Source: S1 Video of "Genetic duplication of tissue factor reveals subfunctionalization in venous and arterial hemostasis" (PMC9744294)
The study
The authors use CRISPR/Cas9 to make zebrafish lacking one or both copies of the tissue factor gene (f3a and f3b), which starts blood coagulation, and test what each copy does in clotting, survival, vessel development and the response to chemical stress.

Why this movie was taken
It is the control example for the chemical stress experiment, in which larvae were exposed from 3 days post fertilization (dpf) for 16 hours to 25 µM epinephrine and 0.01% hydrocortisone, and their hearts were then scored by an observer blinded to genotype. It shows the heart region of one living control larva at 4 dpf. The exact genotype, and whether this control larva received the stress treatment, are not stated. Single panel, apparently transmitted light in colour; no fluorescent marker is mentioned, so colours are not reporters. 80 frames; frame interval, playback speed and scale are not given, and no clock or scale bar is visible.

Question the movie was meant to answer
What do the heart's motion and the space around the heart look like in a control larva at this age?

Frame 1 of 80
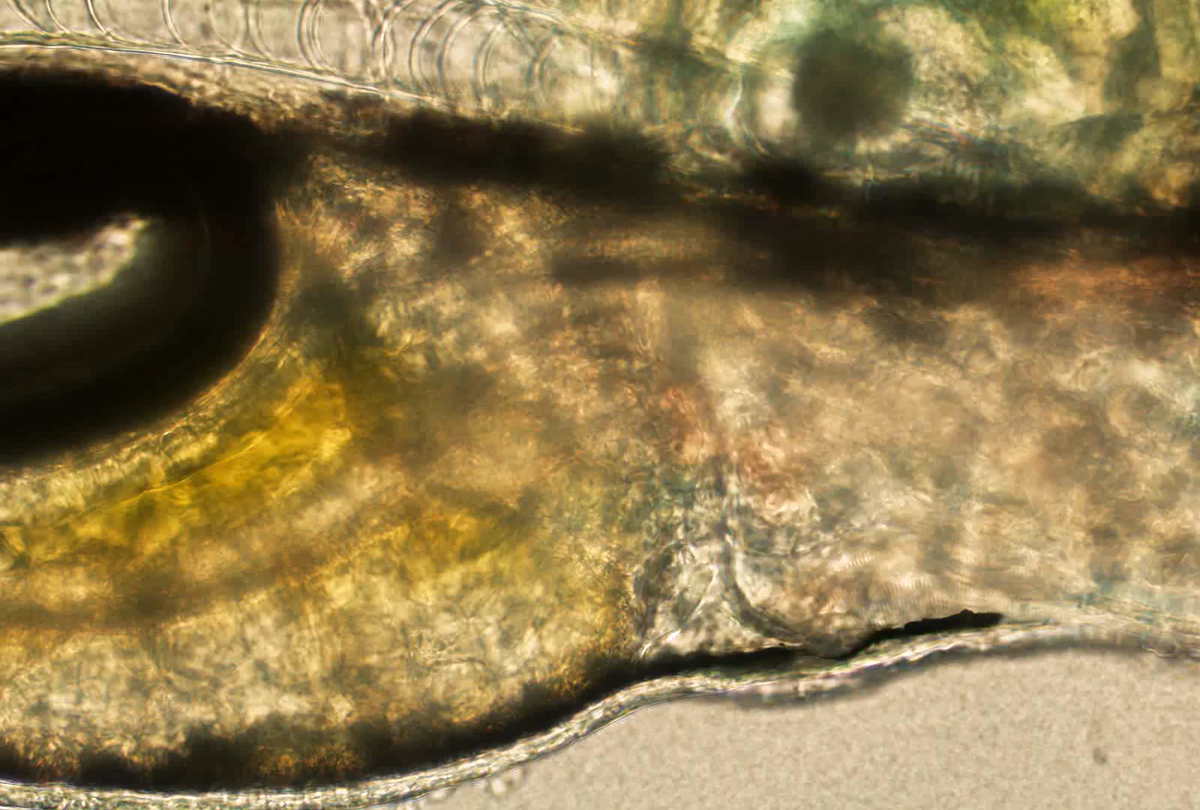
The two-chambered heart of this larva lies ventrally between the front of the yolk and the jaw and gill region. Venous blood enters the atrium through the sinus venosus, passes to the ventricle and leaves through the bulbus arteriosus toward the gill arches. Pacemaker cells near the inflow start each wave of contraction, and the pericardial sac gives the chambers room to move. Tissue factor starts coagulation when it binds plasma factor VII, so the study asks how losing f3a or f3b alters clotting and tolerance of epinephrine and hydrocortisone. Epinephrine would be expected to drive the heart harder, and a failing heart often shows weak motion, pooled blood or pericardial oedema, while a bleeding one could fill its pericardial sac with blood.

This control larva looks well developed, with an intact vacuolated notochord and a dark-rimmed structure above the yolk that is probably the gas-filled swim bladder. Two haemoglobin-tinted patches beside a fine boundary in the heart region suggest blood in the chambers or inflow, though I cannot confidently separate atrium from ventricle. Beneath them, thin curved walls enclose a small clear wedge on the yolk side, which could be a recess of the pericardial space or a tissue space between pericardium and yolk. The ventral body wall does not balloon outward, which argues against marked oedema or bleeding into the sac. One frame cannot show whether the heart is beating or blood is flowing.

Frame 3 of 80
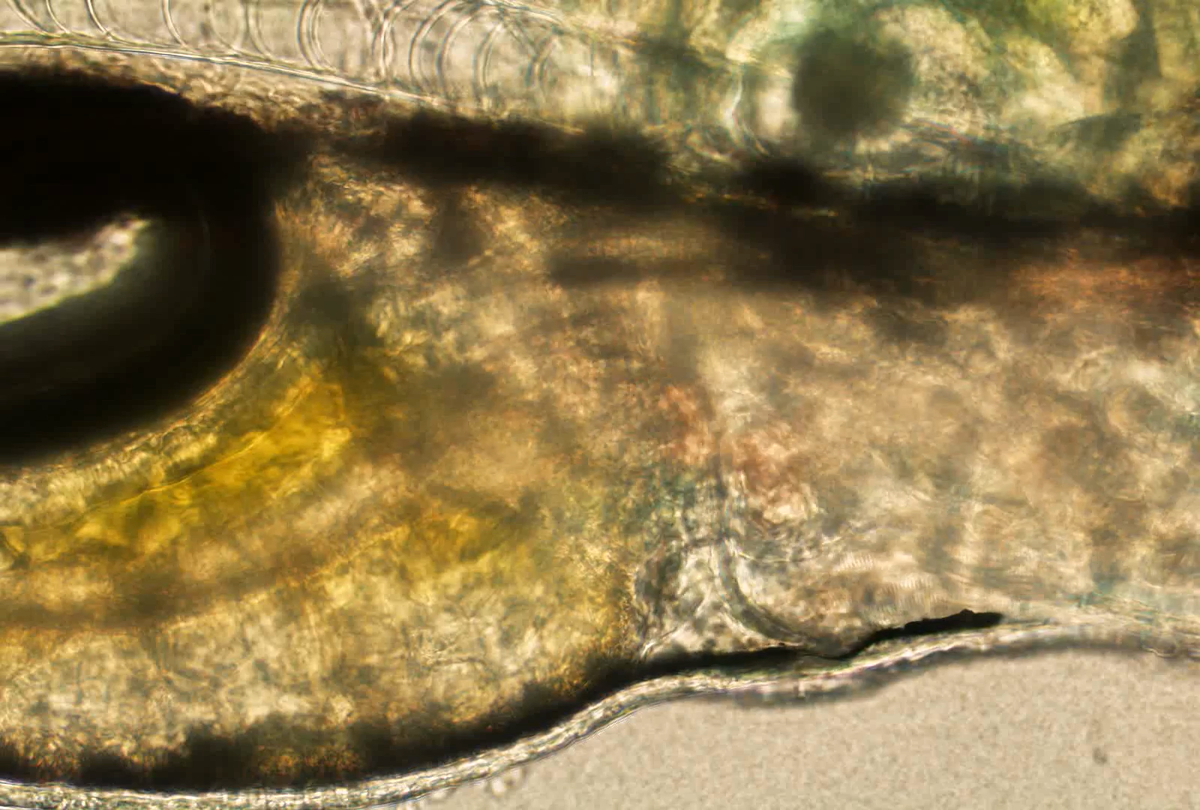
The headward chamber is probably taking in blood. Its tinted patch deepens and spreads ventrally, and the thin arc just below it bows further toward the ventral body wall, as expected of a relaxed chamber stretched by inflow. The faint tint closer to the ventral body wall pales slightly over the same frames, so a second compartment may be finishing its emptying. The notochord and the swim bladder rim hold still, so this is local filling and wall motion rather than a twitch or drift of the whole larva.

The patch on the yolk side of the fine boundary keeps its tint, so that compartment has not visibly emptied. Individual erythrocytes cannot be followed here, leaving flow direction unresolved, and the step is small enough that I cannot yet name the chamber or the phase with confidence. The clear wedge keeps about the same size and the ventral body wall shows no bulge, so there is still no sign of oedema.

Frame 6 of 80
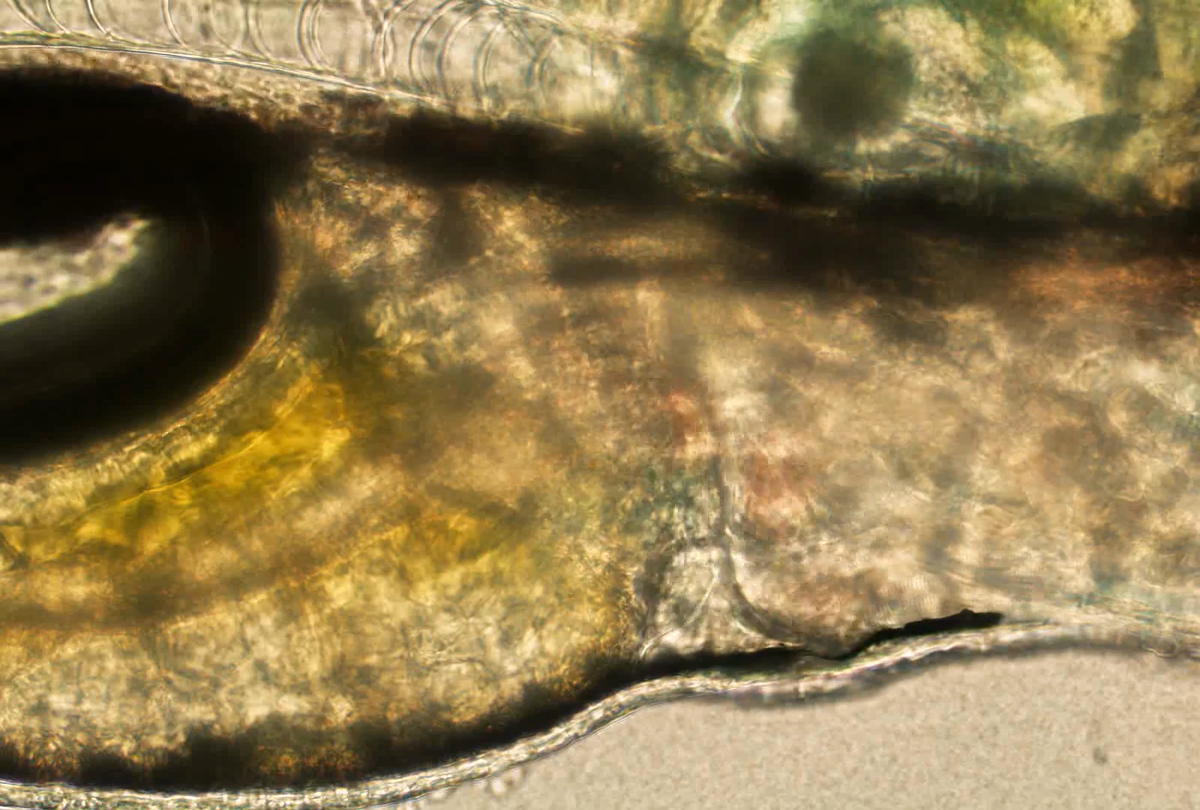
The heart is beating: the chamber headward of the boundary fills until about frame 5, and by this frame it has begun to contract and is probably passing blood from the atrium into the ventricle. Its tinted patch first deepens and swells ventrally, then pales at the end nearest the inflow while the end nearest the ventral chamber is still full. That order fits a wave of atrial contraction starting at the inflow. The thin arc beneath it fades in the last step, as a blood tint appears closer to the ventral body wall. In zebrafish of this age the ventricle lies ventral to the atrium, so atrial contraction pushing blood through the atrioventricular canal would fit. Wall motion through the focal plane could also change the tint, and I cannot follow single erythrocytes.

The smaller patch behind the boundary, toward the yolk, keeps its tint and may be venous inflow. The boundary curves down to the body wall, so it now looks more like the rear pericardial wall than the partition between chambers I had considered. That would put the clear wedge behind the main pericardial space, unless it is a rear recess of it. The membranes crossing the wedge have only just begun to move, and the body wall shows no bulging.

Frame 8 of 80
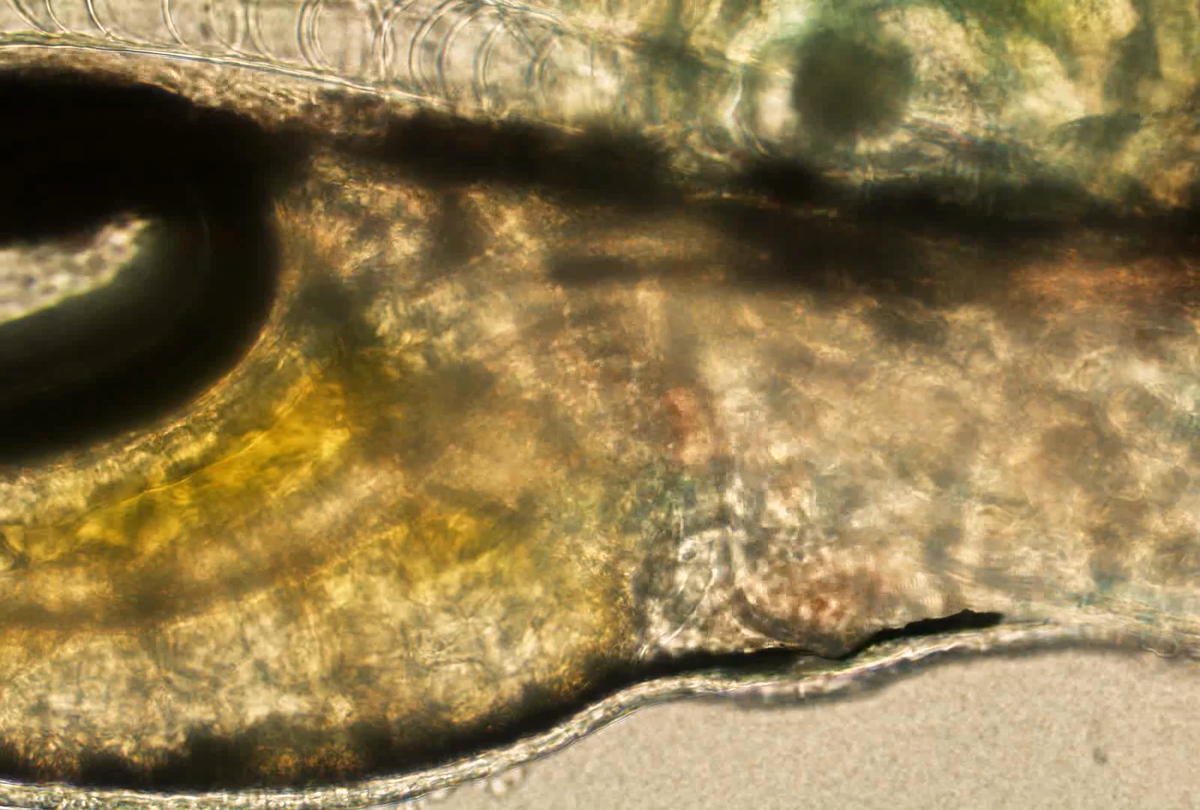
The atrium has finished most of its contraction and the ventricle is filling, which strengthens the earlier reading of atrium-to-ventricle transfer. The blood tint in the dorsal chamber, just headward of the fine boundary, largely disappears in the first step, leaving a small pale remnant. Over the same step the ventral chamber by the body wall gains nearly all of its tint, and it stays full through this frame. This reciprocal change is hard to explain by focus alone. Contracting atrial myocardium is probably driving blood through the atrioventricular canal into a relaxed ventricle.

The small patch on the yolk side stays tinted, as expected if venous blood collects in the sinus venosus until the atrium relaxes; slight backflow is also possible. The curved band hugging the filled ventral chamber does not move as that chamber fills, which suits a fixed rear pericardial wall better than ventricular muscle. The clear wedge changes most: its roof lifts toward the emptied atrium by about a sixth of the wedge's height, and the membranes inside it swing toward the yolk. The shrinking atrium probably pulls this tissue up or makes room for it. The ventral body wall barely moves and does not bulge.

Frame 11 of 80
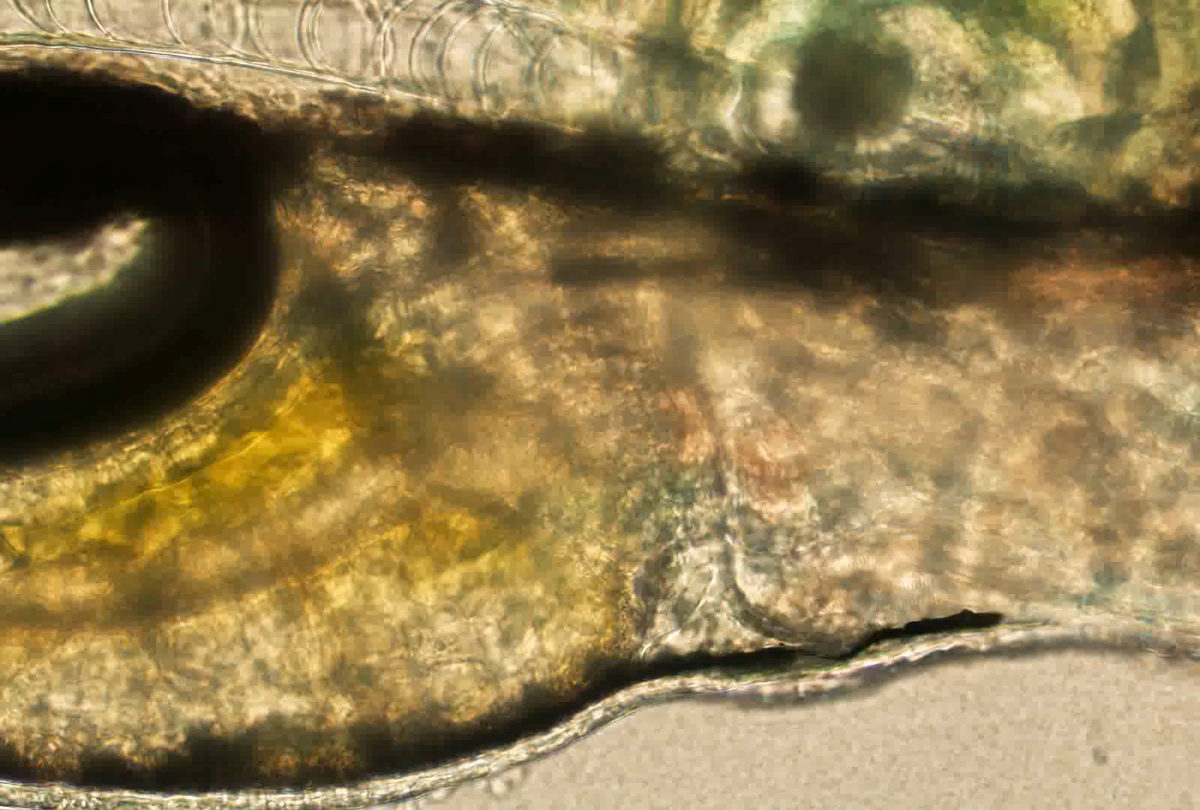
The ventricle is now ejecting while the atrium refills, so the cycle has moved from atrial contraction to ventricular systole with atrial diastole. The ventral chamber stays full for one more frame, then loses its blood tint over the next two and is nearly empty by this frame. Tint returns just headward of the fine boundary, first at the end nearest the inflow and then as a broad patch. That first return comes by frame 9, before the ventricle pales, so the relaxing atrium is probably taking stored blood from the sinus venosus, and ventricular ejection cannot be what starts it. The yolk-side patch pales only slightly, as expected if venous return tops it up.

Ventricular blood probably leaves through the bulbus arteriosus, although I cannot see the outflow. Backflow through the atrioventricular canal could add to the atrial tint, but filling that begins at the inflow end favours forward flow. The curved band stays put as the ventricle empties, again like a fixed rear pericardial wall. The roof of the clear wedge sinks back as the atrium fills, so the lift seen at frame 8 was part of the beat rather than fluid building up.

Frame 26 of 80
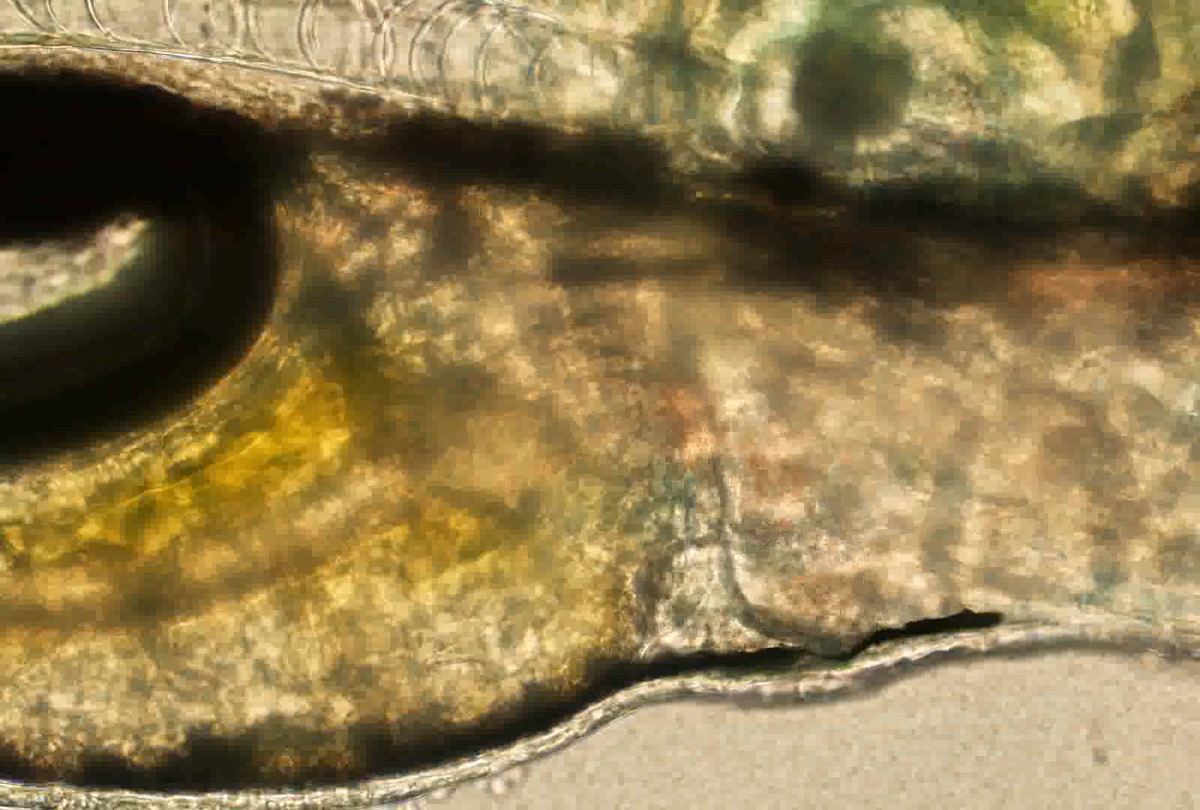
The heart keeps a regular, sequential two-chamber rhythm, and by this frame the atrium is starting another contraction. Its blood tint tightens beside the rear pericardial wall and nearly vanishes within two or three frames, while the ventricle against the ventral body wall darkens. The atrium then refills in two stages: about two thirds of its tint returns in roughly two frames as the ventricle pales, and the rest creeps back until the next contraction. The same state returns every ten frames, matching the atrial contraction at frame 6. Pacemaker firing at the inflow, followed by delayed conduction through the atrioventricular canal, probably sets this order; in other studies zebrafish hearts show such a conduction delay from 2 dpf (PMC8371477). Without a frame interval, I cannot give a heart rate.

The yolk-side inflow looks deepest when the atrium is empty and stays tinted during refilling, so stored venous blood is never visibly used up. Neither chamber stays filled with pooled blood. The roof of the clear wedge rises when the atrium is empty and sinks as it refills, and the wedge shows no lasting enlargement. The body wall keeps its outline, still arguing against oedema.

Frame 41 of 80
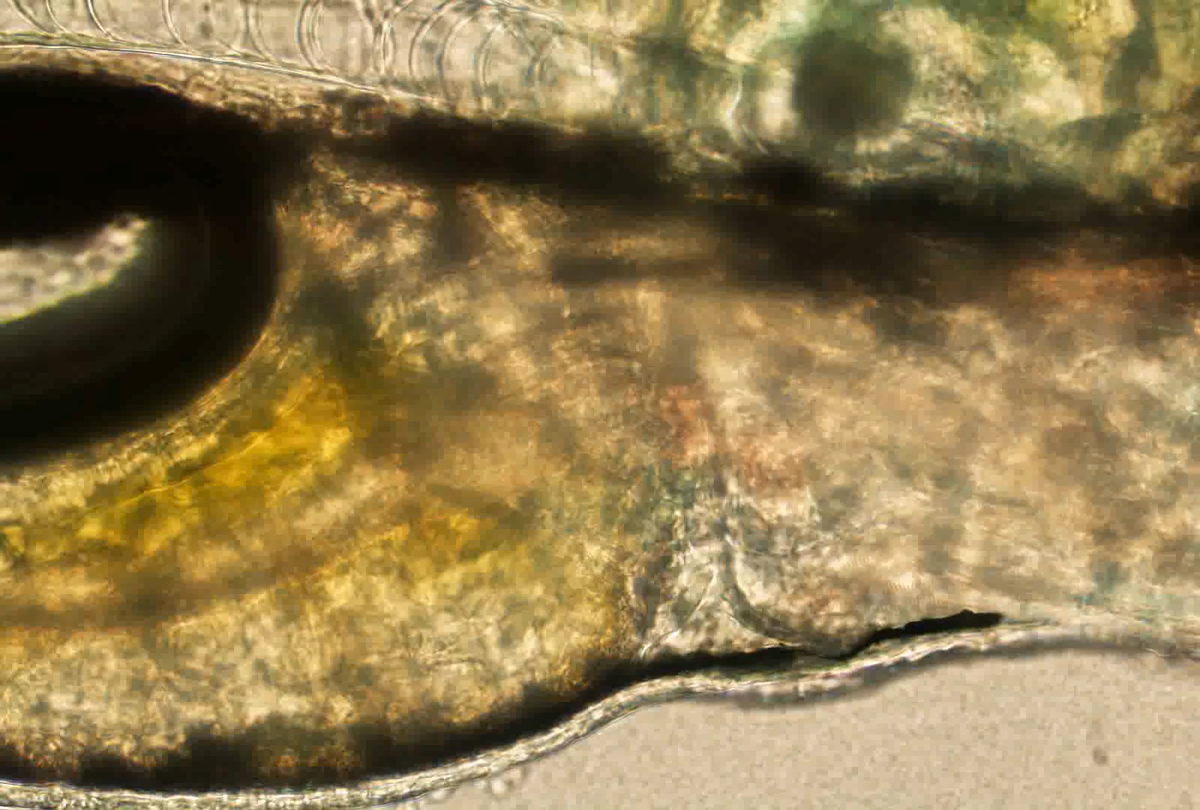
The heart is still alternating atrial and ventricular ejection, and this frame falls at late ventricular ejection with the atrium refilling. In the latest beat the atrium holds its blood tint, then loses nearly all of it in about two frames as the ventricle by the body wall darkens. The ventricle stays full briefly, then pales to a faint remnant by now, while tint returns to the atrium. The beat still spans about ten frames, so I see no slowing or skipped ventricular beat. Quick atrial emptying and slower refilling probably reflect near-synchronous myocardial activation followed by passive venous return.

The inflow patch keeps its tint throughout, so blood is probably always waiting at the sinus venosus. Because one chamber fills as the other empties, total heart volume probably varies less than either chamber does. The membranes in the clear wedge flex and return without lasting widening, so oedema remains unlikely. Neither chamber retains a fixed blood mass, but small clots could escape this view.

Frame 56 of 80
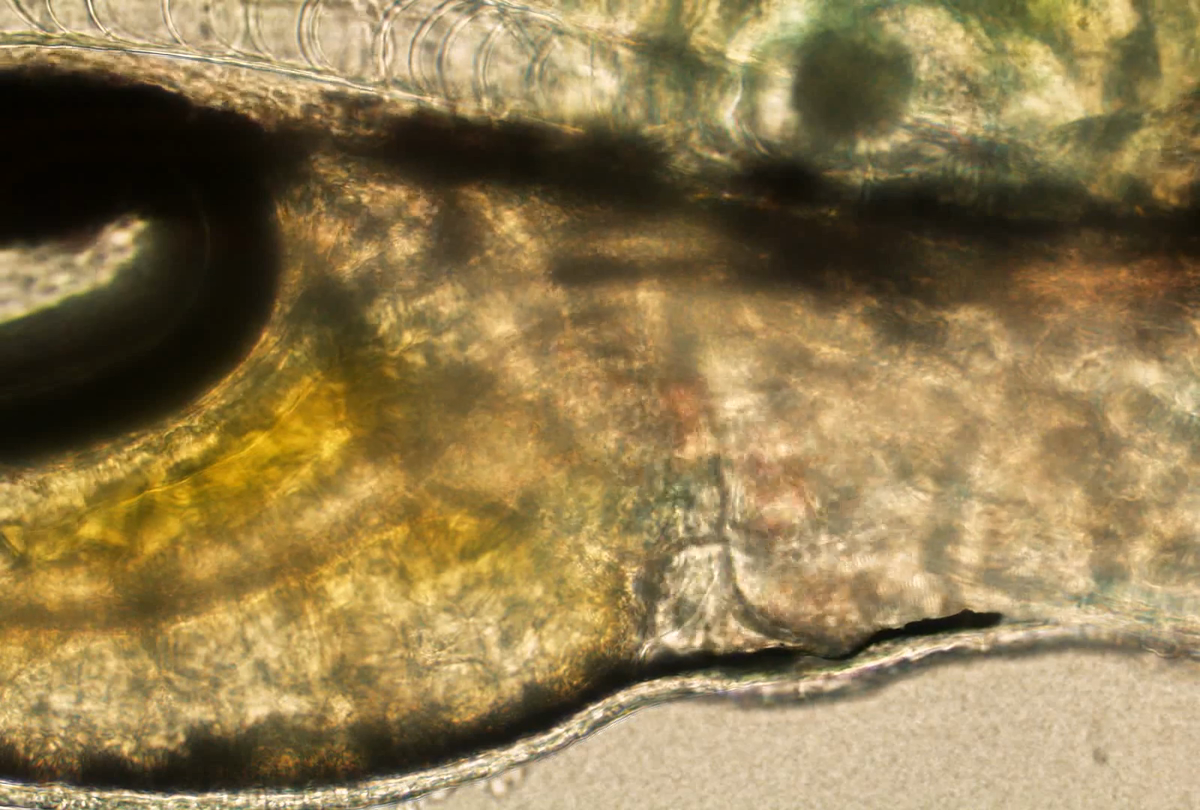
The heart's working state has not changed: the atrium is again contracting, and its tight blood patch, the part-filled ventricle and the inflow almost reproduce their state ten frames earlier. The added detail is in how each chamber fills. The ventricle stays pale while the atrium swells ventrally, and darkens only as the atrium empties, so I see no passive early filling and atrial contraction probably supplies most ventricular blood. In other work on adult zebrafish, ventricular filling likewise occurs mainly during atrial contraction (PMC5278526).

Atrial refilling starts at the inflow end while the ventricle is still full, around frames 48 to 49, and then overlaps ventricular ejection. Waiting venous blood and atrial relaxation therefore probably begin the refilling; the shrinking ventricle may help draw blood in later, within the shared pericardial sac. A thin arc beneath the swollen atrium sharpens at peak filling and fades as contraction begins, so it is probably atrial wall or the edge of the atrioventricular canal. The roof of the clear wedge and the membranes inside it return to their earlier shape without lasting widening, still giving no sign of oedema.

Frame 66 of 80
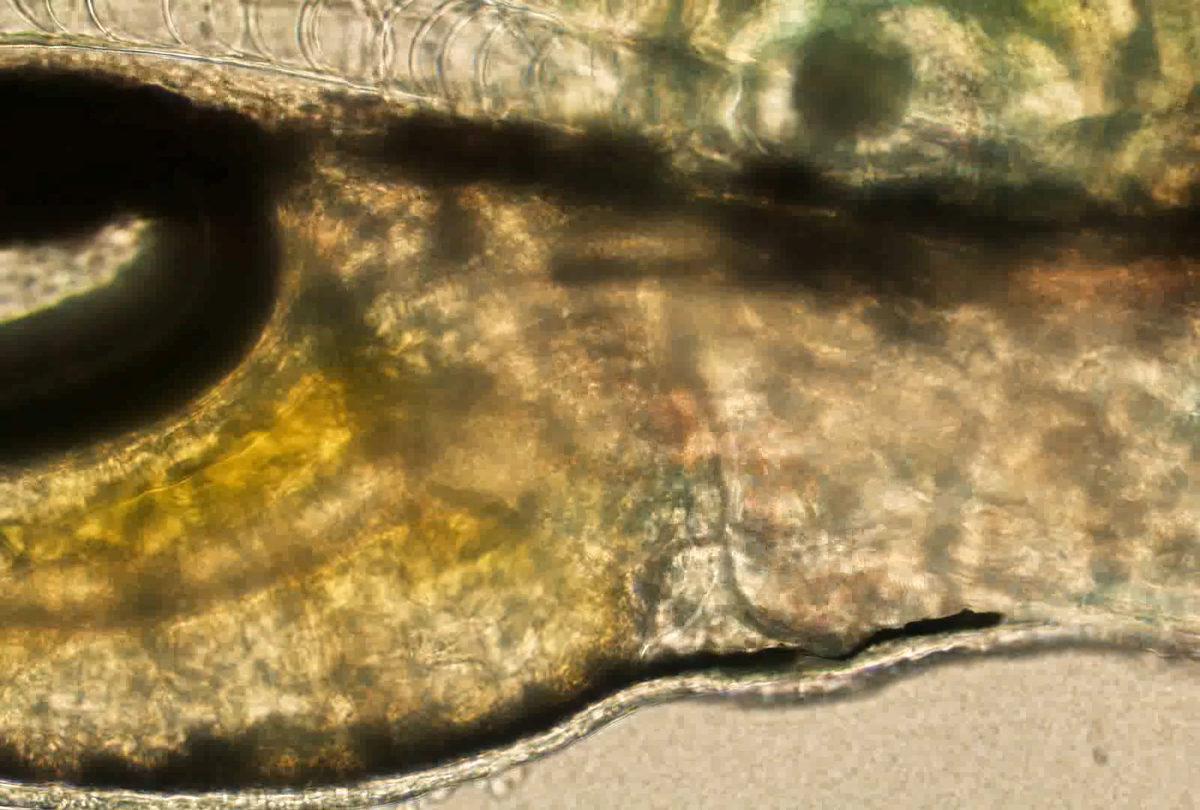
The heart completes another ordered beat, and its working state is unchanged. The atrium empties as the ventricle darkens and holds its blood briefly. The ventricle then pales while tint returns to the atrium, and another atrial contraction is under way by this frame, ten frames after the last to within a small fraction of a frame. The atrium looks slightly paler than it did at frame 56, but its emptying has reached the same stage, so the pacemaker shows no change in rate.

Tint returns first at the inflow end of the atrium, a frame or so before the ventricle pales. Most of the rest comes back within the next two frames, and the lower part of the atrium, toward the ventricle, goes on filling slowly until contraction. Stored blood at the tinted inflow entering a relaxing atrium explains that start best, while ventricular ejection may still help draw in what follows.

The roof of the clear wedge lifts while the atrium is empty and returns to its earlier position. The wedge is no wider after the beat and the ventral body wall does not bulge, so there is still no visible pericardial oedema.

